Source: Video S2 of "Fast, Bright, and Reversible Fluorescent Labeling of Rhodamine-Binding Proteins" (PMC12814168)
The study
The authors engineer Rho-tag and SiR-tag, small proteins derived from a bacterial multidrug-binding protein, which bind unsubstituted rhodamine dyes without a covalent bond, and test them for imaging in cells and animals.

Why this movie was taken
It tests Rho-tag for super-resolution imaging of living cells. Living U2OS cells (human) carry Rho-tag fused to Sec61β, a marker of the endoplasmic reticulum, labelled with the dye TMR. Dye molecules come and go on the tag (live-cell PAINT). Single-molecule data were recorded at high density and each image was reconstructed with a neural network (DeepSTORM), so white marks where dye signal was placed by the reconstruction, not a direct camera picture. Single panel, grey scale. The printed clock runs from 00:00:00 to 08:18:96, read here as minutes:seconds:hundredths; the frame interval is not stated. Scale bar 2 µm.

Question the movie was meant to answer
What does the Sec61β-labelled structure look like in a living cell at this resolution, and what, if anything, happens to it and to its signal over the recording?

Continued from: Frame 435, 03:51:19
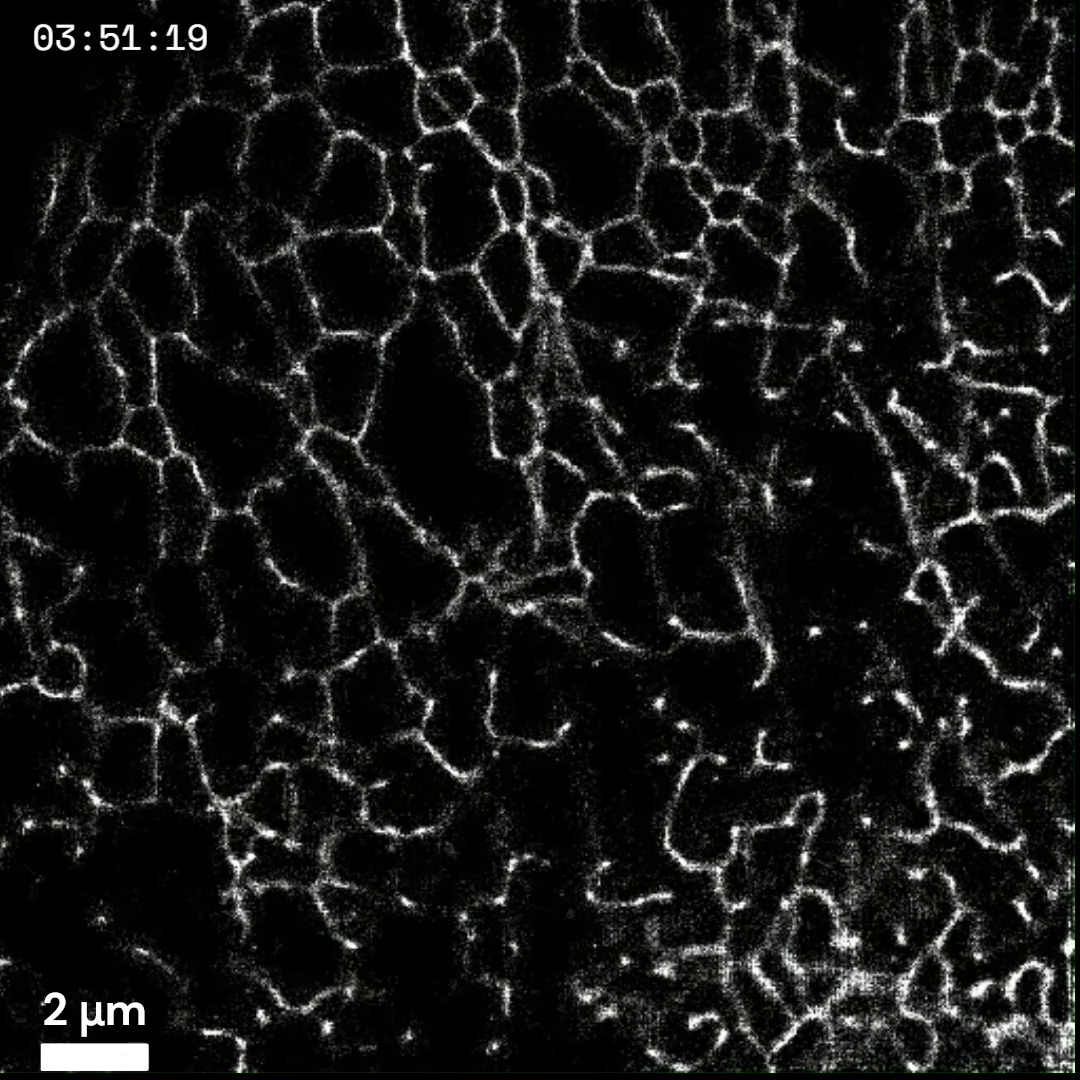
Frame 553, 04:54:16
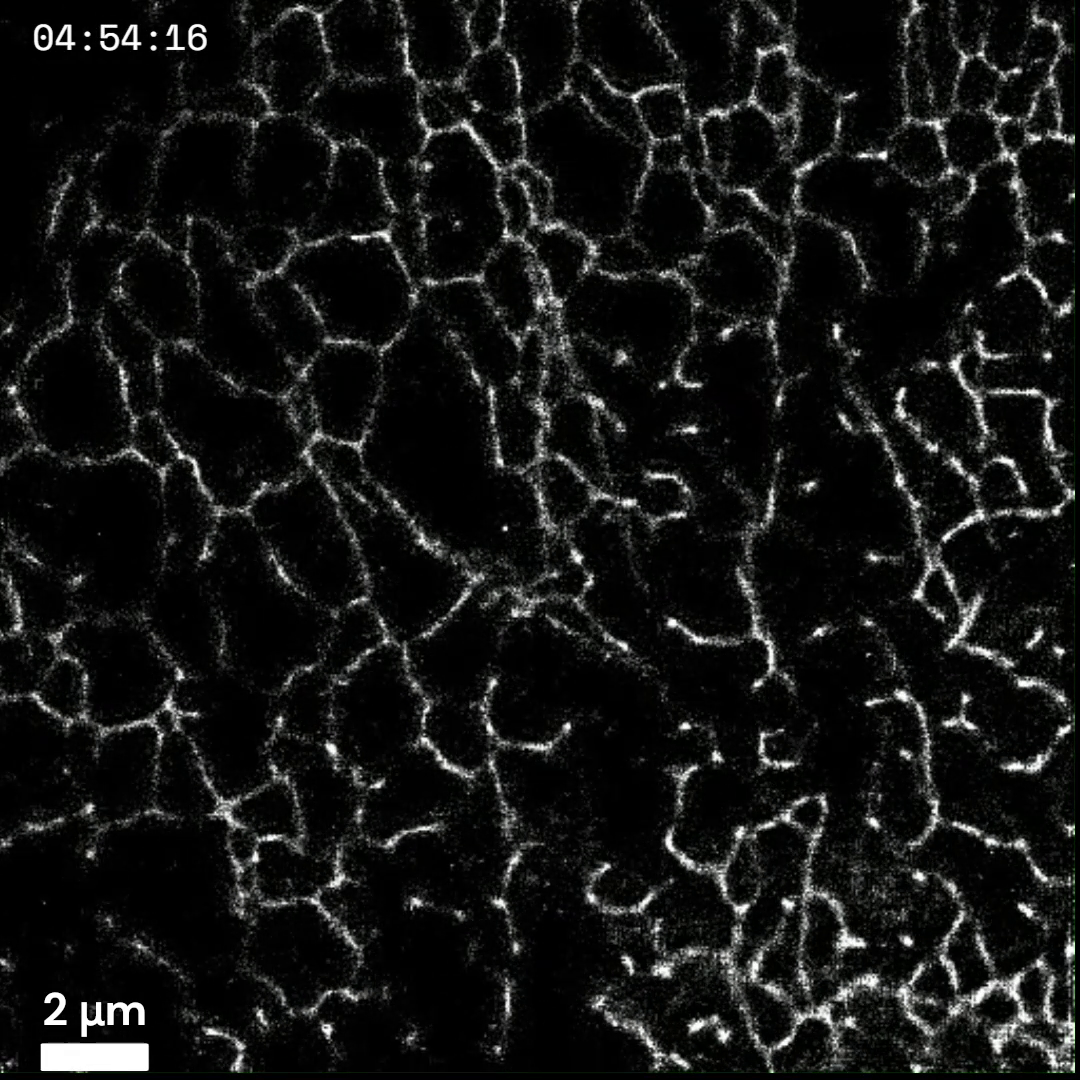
The ER is joining scattered segments into longer tubules while the web as a whole thins. Across the flatter web, about two-thirds of the tubule length seen at 68 s is still traced, against about 90% in the thicker lower right, so the loss is gradual and uneven. Right of centre, the hooked stub noted at 231 s becomes part of a tubule several micrometres long by about 262 s, so its earlier shortening was temporary. In the lower centre, an L-shaped tubule extends downward from about 262 s and meets the segment below. Both changes suggest tip extension and fusion, probably along microtubules, though movement into focus is possible.

In the thicker region, a tubule rising from a junction first leans toward a Y-shaped fragment, loses that link by about 273 s, then becomes continuous with a neighbouring arc by 283 s. It appears to exchange partners. Left of the long central polygon, a detached wall leaves a blind arc and merges two spaces.

The hazy wedge in the central bundle narrows late into a band, weakening the stable-sheet reading and favouring a mobile tubule cluster. The tubules that remain are sharply drawn at 294 s, so TMR still labels them; the thinning web may reflect real retraction, membrane leaving focus or some loss of signal.

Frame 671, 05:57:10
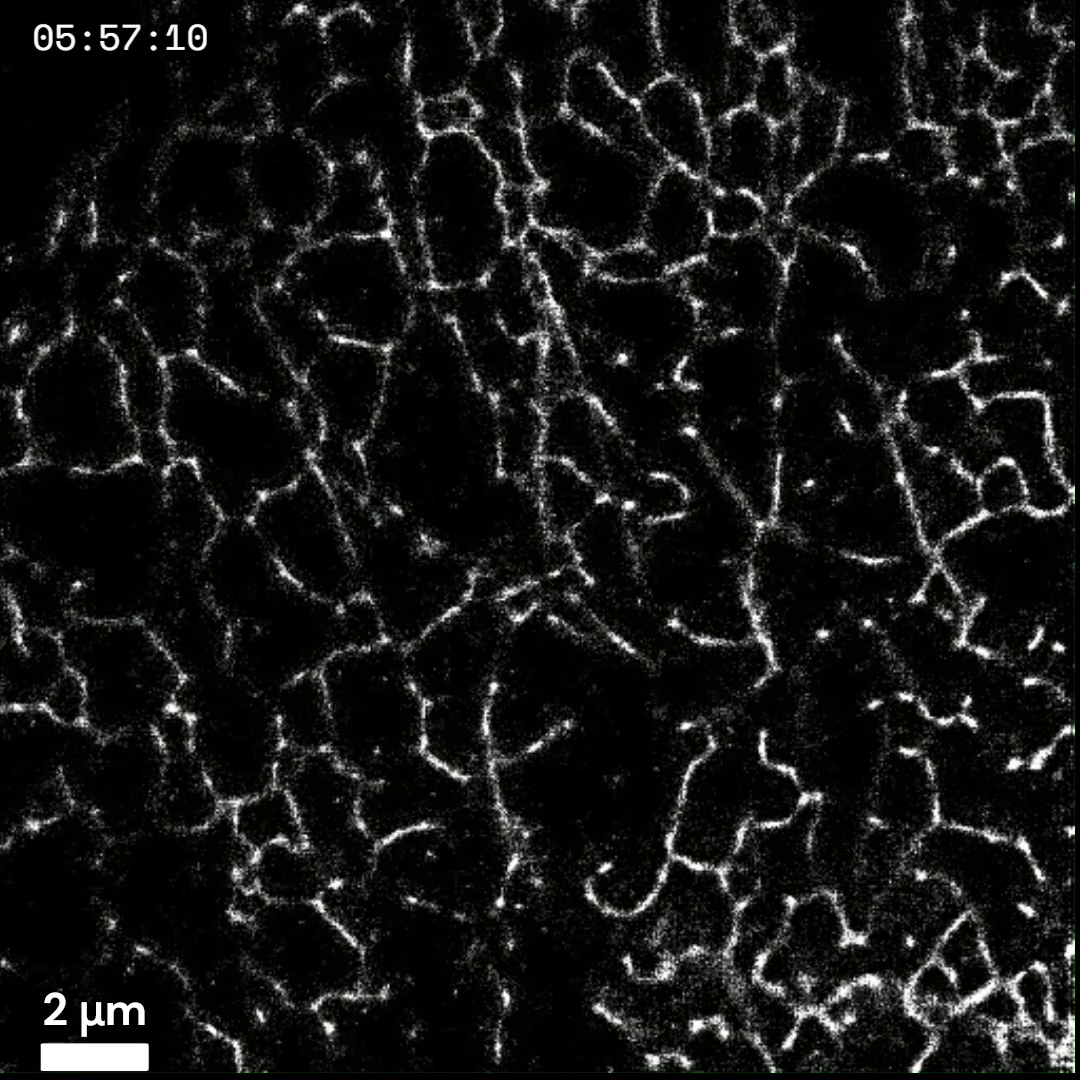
The ER is rewiring its thicker side while walls are lost from the flatter web. In the lower right, a tubule becomes continuous with a neighbouring hook by about 305 s, forming a long J-shaped tubule that persists to 357 s. Beside it, a C-shaped fragment opens to an L and by about 337 s runs into the tip of the neighbouring loop; as it does, the loop's long limb weakens and separates from the tubule below. The loop thus appears to trade one connection for another, through fusion and detachment, although focus changes remain possible.

Right of centre, a faint oblique strand strengthens into a tubule joined to the long straight one, and a ring about 0.8 µm wide forms by 305 s and lasts. Meanwhile the long central polygon's lower-left wall breaks into points and a small polygon beside it loses its lower wall, suggesting detachment and retraction.

The central haze widens again, then resolves into two diverging strands, further favouring mobile tubules over a sheet. In the upper left less than half of the traced length still belongs to pieces longer than 1 µm, so the web there is becoming discontinuous. This continues the thinning already under way and could be real breakage, membrane leaving focus or fewer localizations.

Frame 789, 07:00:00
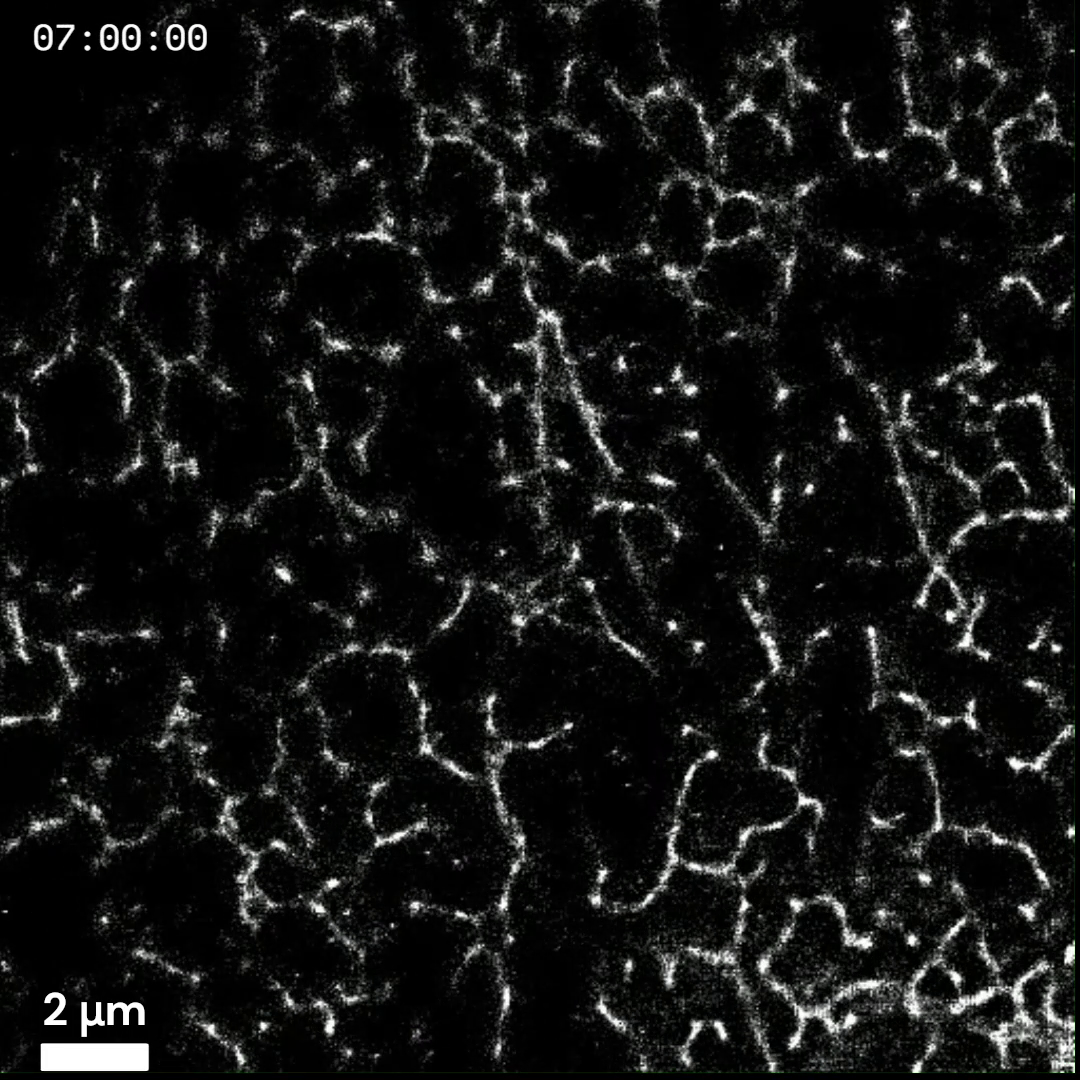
The ER is still rewiring locally, but much of its flatter web is turning into rows of points. In the central bundle, the right-hand strand lengthens and meets a tubule segment below by about 377 s, forming a long, steep tubule that persists for tens of seconds before its lower part becomes faint. By 420 s the two strands diverge cleanly from one junction, further favouring mobile tubules over a sheet. In the lower centre, separated segments become one long tubule, consistent with tip fusion.

Across the left and upper web, many walls become rows of points, and the long vertical tubule right of centre loses its middle. Many points still lie along earlier polygons. Sparse localizations alone are an unlikely cause, because randomly thinning the signal of an earlier, intact web to a tenth still leaves continuous tubules. The points more likely mark places where membrane remains while the tubule between them has broken, retracted or sloped out of the imaged plane. The J-shaped tubule and its neighbours in the thicker region remain well traced, so whatever the cause, it acts unevenly across the cell. Exchange of TMR evidently still labels the membrane that stays in view, but a local loss of signal cannot be excluded.

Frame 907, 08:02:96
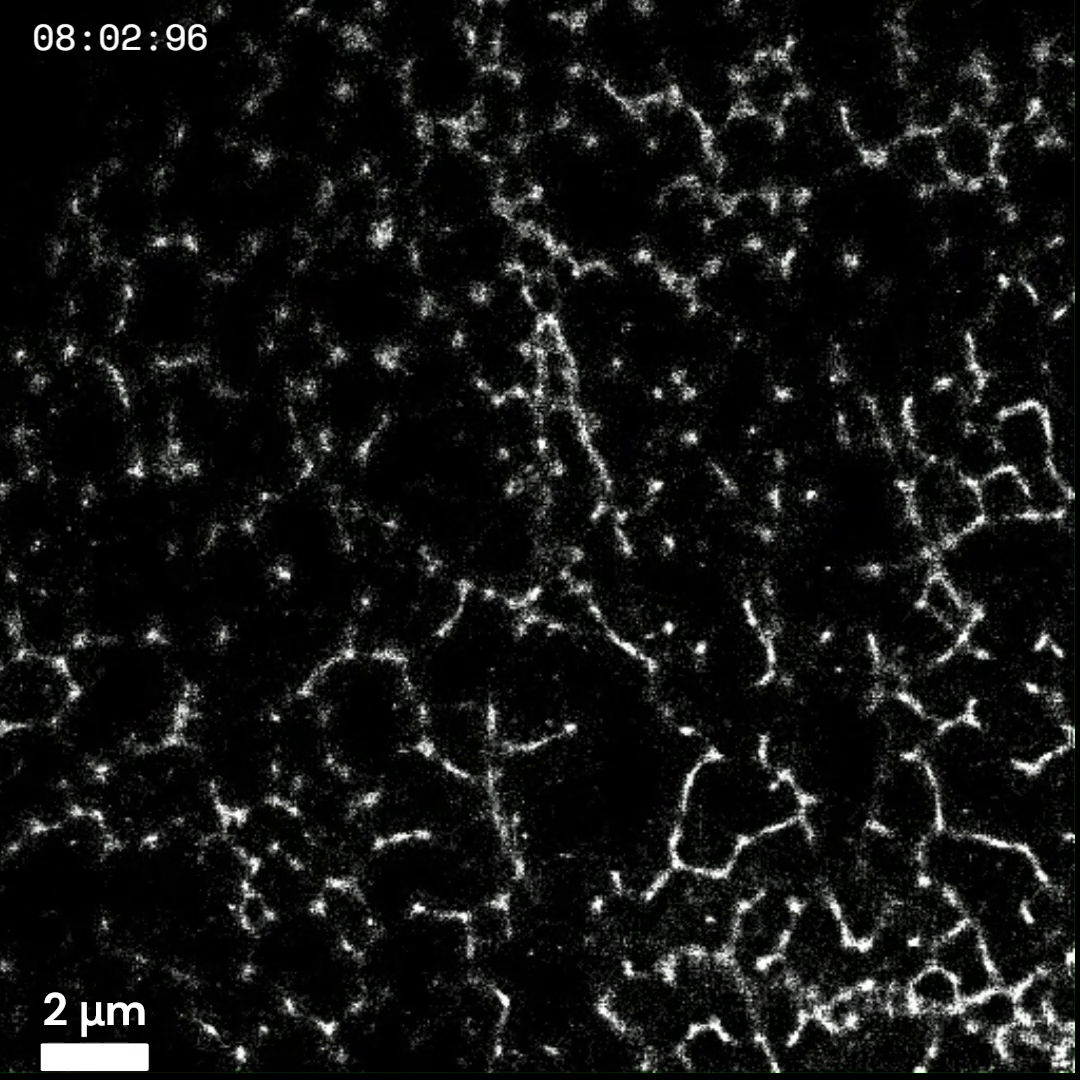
The ER is losing continuity across much of its flatter web, while the thicker side is both intact and slow to change. In the upper left, traced length is now under a third of that at 68 s and nearly all of it is in pieces shorter than 1 µm; in the thicker lower right about 80% remains, and roughly 80% of it lies where tubules ran a minute earlier. A few links still form: in the lower centre, an oblique tubule lengthens and nearly or fully joins the top of the J-shaped tubule by about 472 s. The J loses its hooked end, leaving a short straight branch, and the polygon beside it appears to separate from the tubule below.

Right of centre, the V-shaped tubule pair fades in place to short pieces. About 60% of the upper-left points, and more right of centre, have held position for a minute, far above chance. That fits fixed membrane remnants better than free vesicles. In other U2OS cells, blocking atlastin breaks the peripheral ER into small vesicles (PMC5021524), so disturbed fusion is one possible cause. Tubules sloping out of focus between anchored points, or dye clusters, are others. The same minute-long stability in the thicker side suggests that remodelling has slowed across the cell, perhaps from light stress, though it has not stopped.

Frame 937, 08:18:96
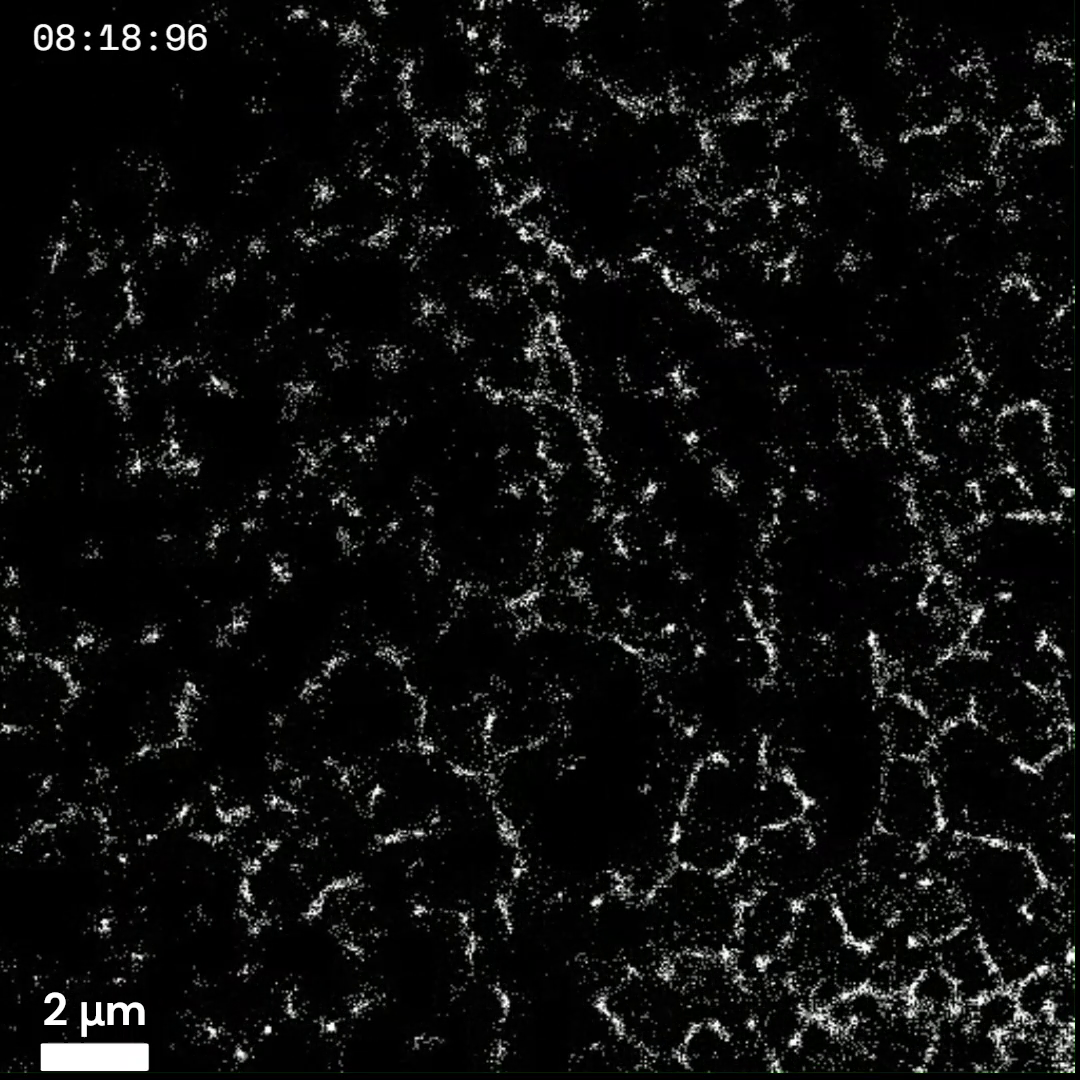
The ER is still making a few connections in its thicker side as the recording ends, although much of the flatter web remains discontinuous. Right of centre, the top of a curved tubule appears to join the Y-shaped fragment above it by about 491 s, and by about 497 s a faint parallel strand helps outline a narrow polygon beside it. Near the top of the central bundle, a short oblique segment lengthens by 1 µm or so. These changes fit tip extension and fusion, though movement into focus could contribute.

Over the last 8 s or so every tubule becomes steadily grainier while the main walls keep their positions. Each image seems to pool about 10 s of raw data, so the final images probably have progressively fewer to draw on; this is not ER collapse or abrupt dye loss. It also works as a test: with so little data, the thicker side's tubules still appear as grainy but followable lines, not as fixed points. The points in the flatter web are therefore unlikely to be sparse sampling alone. That gradual loss is separate, and may reflect real fragmentation, membrane moving out of focus or local loss of signal. TMR still marks membrane after more than eight minutes.

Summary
The ER of this U2OS cell is a web of tubules joined mainly at three-way junctions, with Rho-tag–Sec61β marking its membrane. From other work, motors and growing microtubules pull tubules out, atlastin fuses them, and membrane tension slides junctions together and closes loops (PMC11494354). The movie fits this picture, although none of these agents is labelled. By 39 s a blind tubule had crossed a polygon and split it, while a small ring closed to a junction. For the first two minutes or so the web remodelled quickly: only about 40–50% of tubule length lay where tubules had run a minute before. Remodelling then slowed, most clearly on the right side, where this reached about 60% by 231 s and about 80% in the thicker lower right late on. That side still rewired, forming a J-shaped tubule by about 305 s. The flatter web thinned gradually from about 68 s, to two-thirds of its traced length by 294 s, and broke increasingly into points after 357 s. The thicker side kept about 80%. The graininess of the last 8 s is probably an end-of-recording reconstruction effect.

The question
The movie answers this partly. It shows clearly that Sec61β-labelled ER is a fine, mostly tubular polygonal network (0 s, 102 s) that remodels by apparent extension, fusion, retraction and ring closure, quickly at first and more slowly later. TMR still draws sharp tubules after eight minutes in the thicker side. The loss of traced network elsewhere is gradual and uneven. Fewer localizations alone do not explain the late points, since thinning an earlier image to a tenth keeps its tubules continuous. The movie cannot separate real ER breakage, membrane leaving the imaged plane and local loss of signal. The brightest parts stay equally bright throughout, so images were probably rescaled one by one and brightness cannot report dye. Without localization counts or a covalent-label comparison, it does not prove that exchange sustains the signal.

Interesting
1. The ER slows and thins together. In a model of the network, tubule growth and junction sliding set both density and rearrangement time (PMC11494354), so fewer new tubules could give both. Light stress is a possible cause. Confidence is high that the imaged network slows and low on why. Vary the light dose, and image a cell with brief exposures spread over the same eight minutes.

2. Late points in the flatter web hold position for a minute, well above chance, as the walls between them vanish. They could be ER remnants, anchored sites such as organelle contacts, tubules sloping out of focus or dye clusters. Blocking atlastin in U2OS cells breaks the ER into vesicles (PMC5021524), so failing fusion is worth testing. Confidence is moderate that the points are real membrane sites and low on identity. Imaging in 3D, and bleaching recovery of a luminal ER marker, would separate sloping tubules from disconnected ones.

3. Hazy membrane in the central bundle narrows, widens, then resolves into two diverging strands by 420 s. Because each image pools about 10 s, moving tubules blur, so this is probably a cluster of mobile tubules rather than a stable sheet. Confidence is moderate for the cluster and low for the mechanism. Faster imaging with labelled microtubules, before and after nocodazole, would test this.

